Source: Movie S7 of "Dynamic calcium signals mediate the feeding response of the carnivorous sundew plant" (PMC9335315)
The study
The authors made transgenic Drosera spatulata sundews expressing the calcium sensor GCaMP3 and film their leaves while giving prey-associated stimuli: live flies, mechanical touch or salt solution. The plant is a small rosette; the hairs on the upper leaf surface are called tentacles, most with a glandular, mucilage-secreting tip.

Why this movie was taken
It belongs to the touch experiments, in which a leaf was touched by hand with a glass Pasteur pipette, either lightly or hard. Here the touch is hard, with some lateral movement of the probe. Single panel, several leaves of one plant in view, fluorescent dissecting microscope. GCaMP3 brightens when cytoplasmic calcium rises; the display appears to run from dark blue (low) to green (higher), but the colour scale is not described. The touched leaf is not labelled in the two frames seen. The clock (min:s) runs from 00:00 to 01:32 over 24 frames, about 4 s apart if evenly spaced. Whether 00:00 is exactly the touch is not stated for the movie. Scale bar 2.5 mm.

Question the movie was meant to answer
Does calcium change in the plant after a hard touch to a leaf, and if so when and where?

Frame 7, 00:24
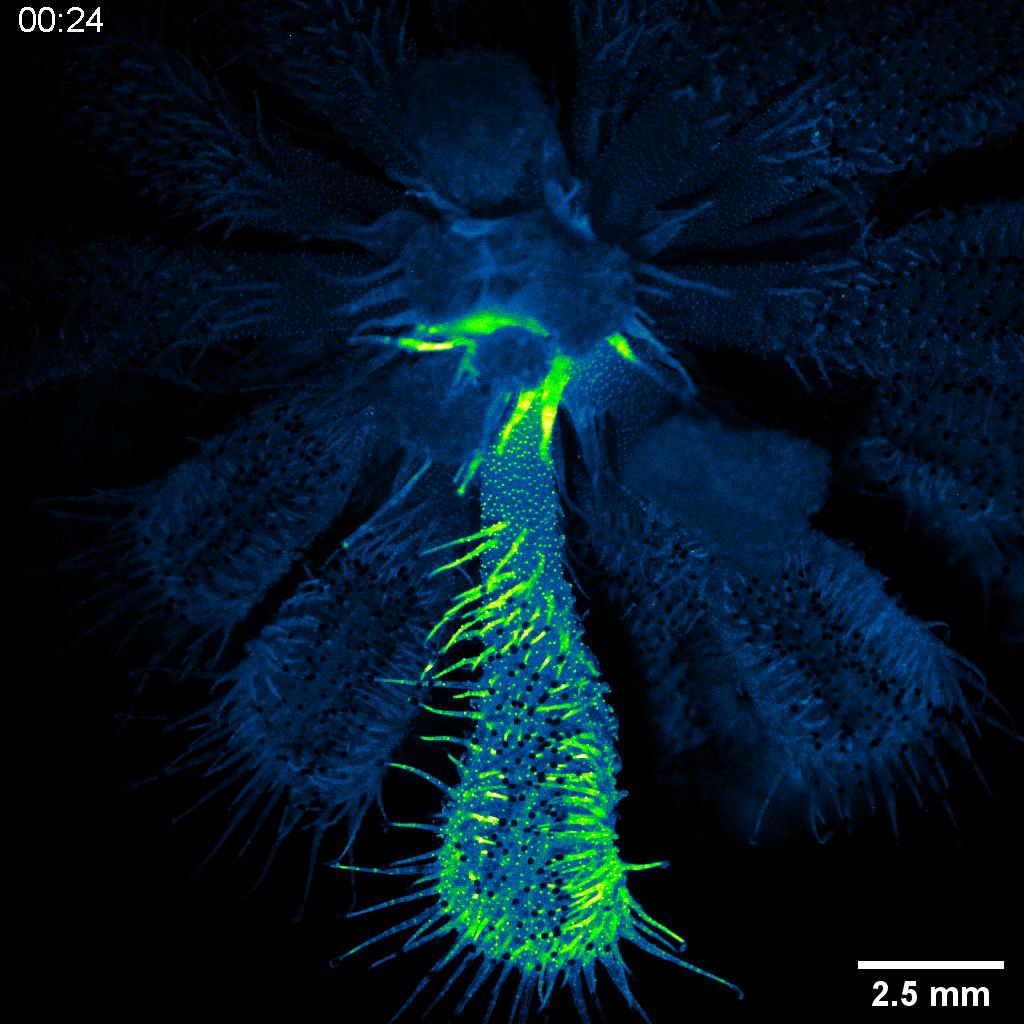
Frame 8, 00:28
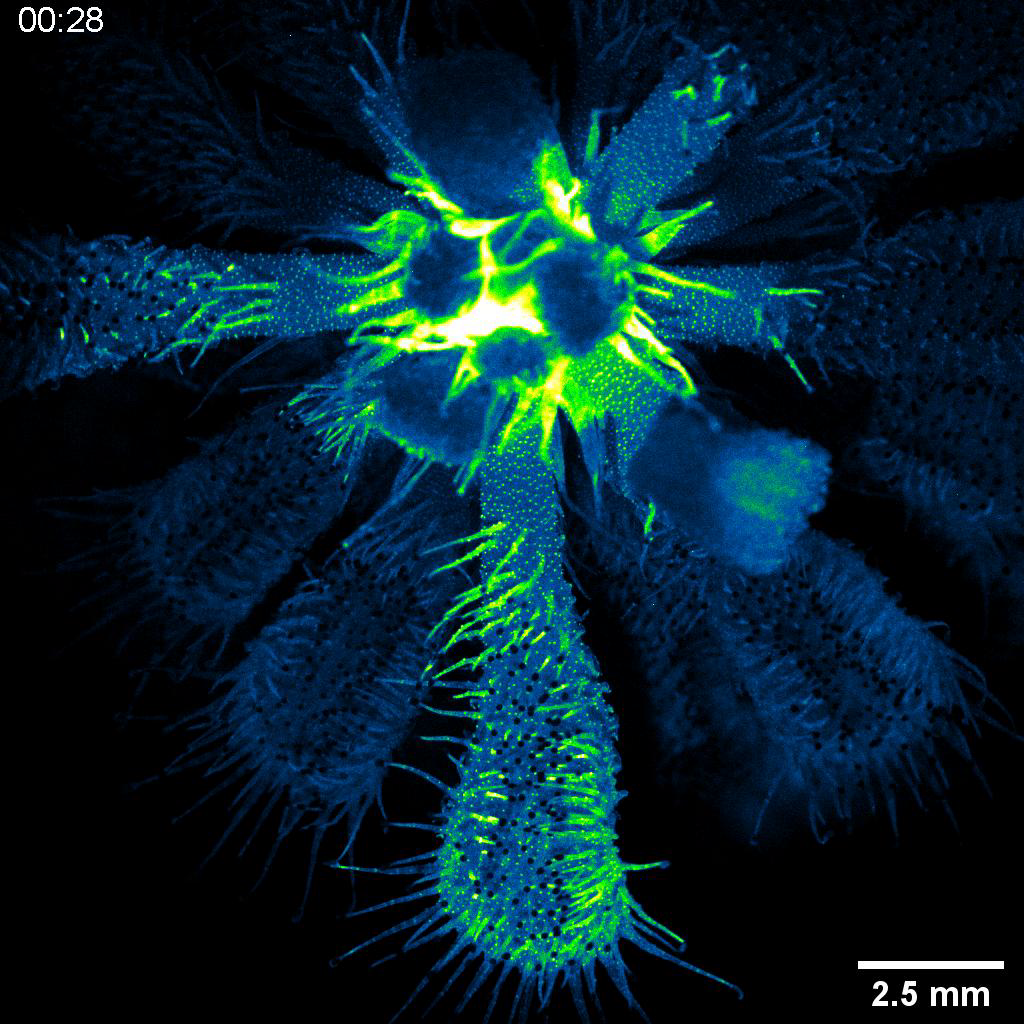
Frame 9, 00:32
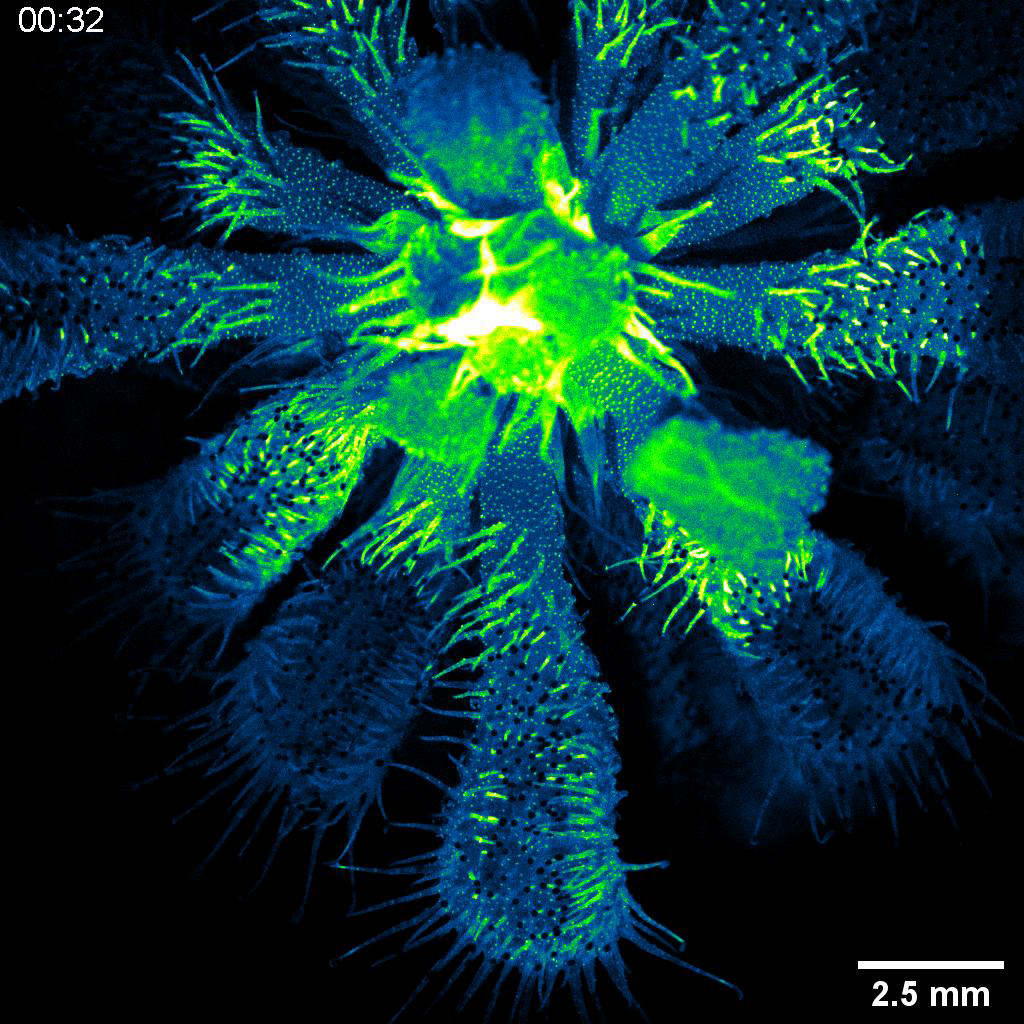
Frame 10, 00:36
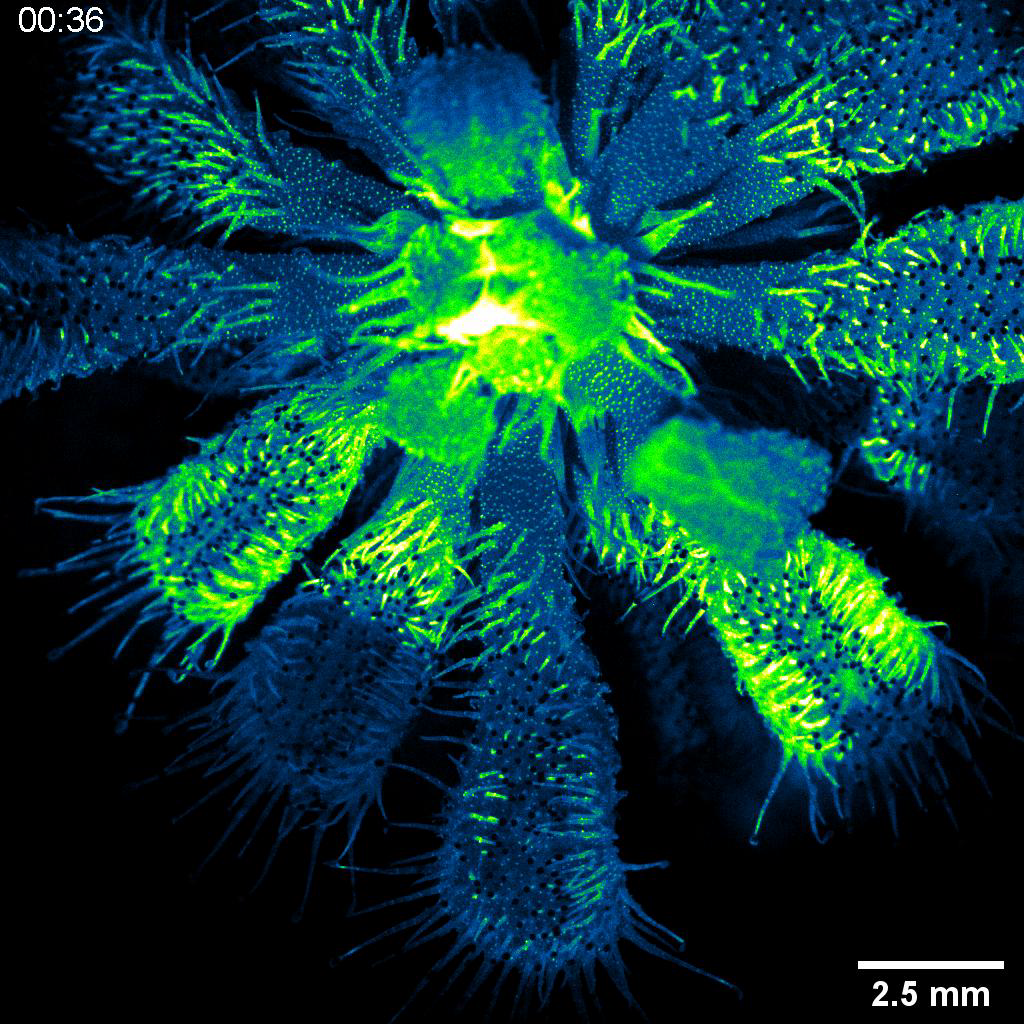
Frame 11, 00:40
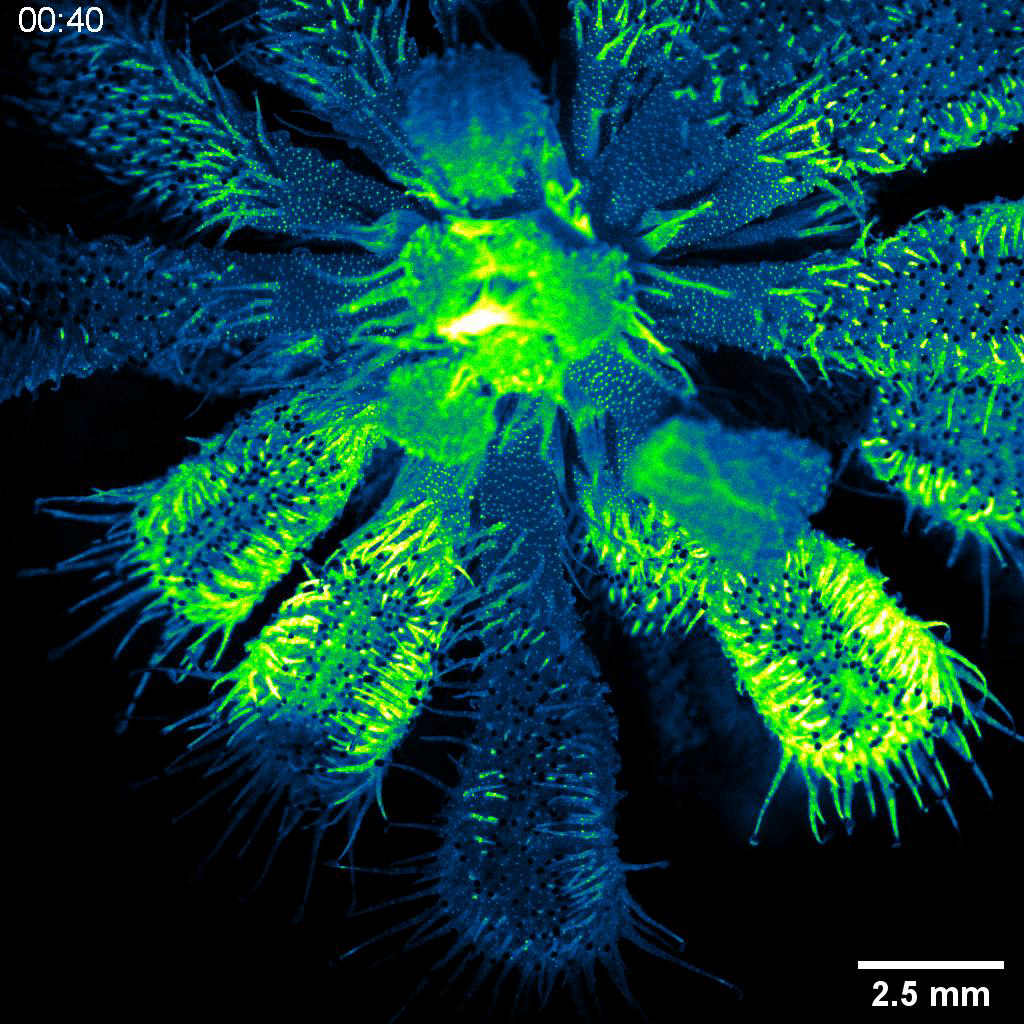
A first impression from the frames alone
One hard touch sends a single calcium wave through almost the whole plant, faster than reported Arabidopsis waves. GCaMP3 rises in the struck leaf by 00:16, reaches the centre by 00:24, other leaves by 00:28 and almost all by 00:32, and fills the last tip by 00:48. Estimated speeds are about 1.3 mm/s in the touched leaf, up to about 1.6 mm/s leaving the centre and about 0.5-0.8 mm/s in older blades. Calcium diffusion alone cannot do this. In Arabidopsis, long-range calcium usually follows wounding or strong damage and favours connected leaves. Here nearly all leaves are recruited. Whether the carrier is electrical, hydraulic or chemical is not shown.

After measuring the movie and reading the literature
Hard touch sends calcium through the whole sundew
In the one plant filmed, rubbing a single sundew leaf hard with a glass rod was followed by a calcium rise in that leaf, the plant's centre and all 12 other leaves checked within about 35 seconds, while a gentle touch of the same leaf stayed local; the authors report this themselves, at a speed they call similar to wounded Arabidopsis.

What could not be tested comes first. Only one hard-touch movie exists, so this is one event in one plant. Nothing here tests injury, the carrier of the signal, blockers or a graded force.

What is seen is clear. After a hard stroke to one leaf (movie 00:12 by comparison with Fig. 1E), calcium rises in that leaf at 00:16-00:20, in the centre at 00:24-00:28, and then in 12 of 12 untouched leaves sampled; 11 of 12 also rise at the tip point. The last tissue responds near 46 s. Arrival runs base to tip in 8 of 12 leaves. Three are simultaneous or only partly resolved at 4 s per frame, and one curled leaf runs slightly tip first.

A jolt of the plant does not explain this. Untouched leaves move less than one pixel, by a test that recovers an imposed shift. In S6 the same leaf is gently touched and visibly pushed. Its blade rises by 111-188 units, while the 12 other leaves rise by at most 10.8, and by under 4 in ten of them; part of that is a shared 6-7% brightness step. S8 shows a similar wave after salt. S2, with a fly, stays local but shows only one leaf.

The first reader's speeds are of the right size but coarse: about 1.1 mm/s in the touched leaf, and 0.2-0.7 mm/s in the inner half of most receiving leaves. The title claim of exceeding Arabidopsis is not supported. The authors report 1.6 mm/s and call it similar to wounded Arabidopsis. That the touch wounded the leaf is the authors' suggestion and my leading inference, not a measurement.

The finding is in the source paper: text, Fig. 1E with this plant, Fig. 1F for speed, and the S7 legend. Fig. 2 has no touch imaging.

On checking, I withdraw one residual point. Slowing within receiving leaves is not shown in S7 (0 of 8 clear), though one blurred leaf in S8 slows, and slowing of distal waves is known in Arabidopsis. The other is weak: 4 of 4 young central blades light about one frame after the tissue between them, but so does another central point.

Verdict: real and striking, but already published; drop the claim of exceptional speed.

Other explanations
1) Whole plant jolted, each leaf stimulated directly: about 2%. Against: untouched leaves shift less than 1 px and arrival is staggered. A brief jolt between frames cannot be seen, but would not give that stagger. 2) Illumination, focus or display change: about 1%. Whole-image steps do exist, 6-8% in S6 frames 7-8 and S7 frame 1, but the wave is several-fold, local and moving. 3) Non-wounding, touch-specific systemic signal: about 30%. For: no visible injury; touch evokes travelling calcium and electrical signals in Mimosa. Against: gentle touch of this leaf did not do it (1 of 1). 4) Earlier gentle touch required as priming: about 5%. S7's start resembles S6's last frame (r=0.969) and tentacles already glow, so the plant was probably not naive; Fig. 1F shows repeated hard touches give slower waves, but no naive hard touch was filmed here.

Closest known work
PMC9335315 (opened, source) is nearest: same result, same plant, same figure. Left as new: only the unplotted details in novel_case. PMC9586480 (opened by search words): in Arabidopsis, wounding, glutamate and salt give rapid vascular then slower distal waves that slow with time; touch gave a local wave with initial speed 11.8 um/s. Same: vascular then distal spread; differs: species, no hard-touch systemic wave in passages read. PMC9663552 (opened by search words): Mimosa wound and touch calcium signals at about 1.3-5.9 mm/s with electrical signals; differs in species and organ. PMC10181276 (opened by search words): Cape sundew electrical signals, cites the source for calcium. PMC10975207 and PMC12411437 (opened, searched for speed words, no match): Arabidopsis systemic wound signals; nothing compared.

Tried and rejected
Slowing within receiving leaves: withdrawn for S7. Whole-frame phase correlation: no positive control, replaced by regional correlation with imposed shift. A check failed part-way. S2 recruited-fraction peak of 0.98 is due to black frames 11-12. Young-blade points in a check were misplaced for the right blade (25.9 s, apparently not late); re-measured at the correct place in a check (29.9 s). Arrival order by leaf connection: dropped, 4-s frames too coarse. Straight fits that crossed steps (8, -4.5 mm/s) and fronts contaminated by neighbouring leaves (low-left) discarded.

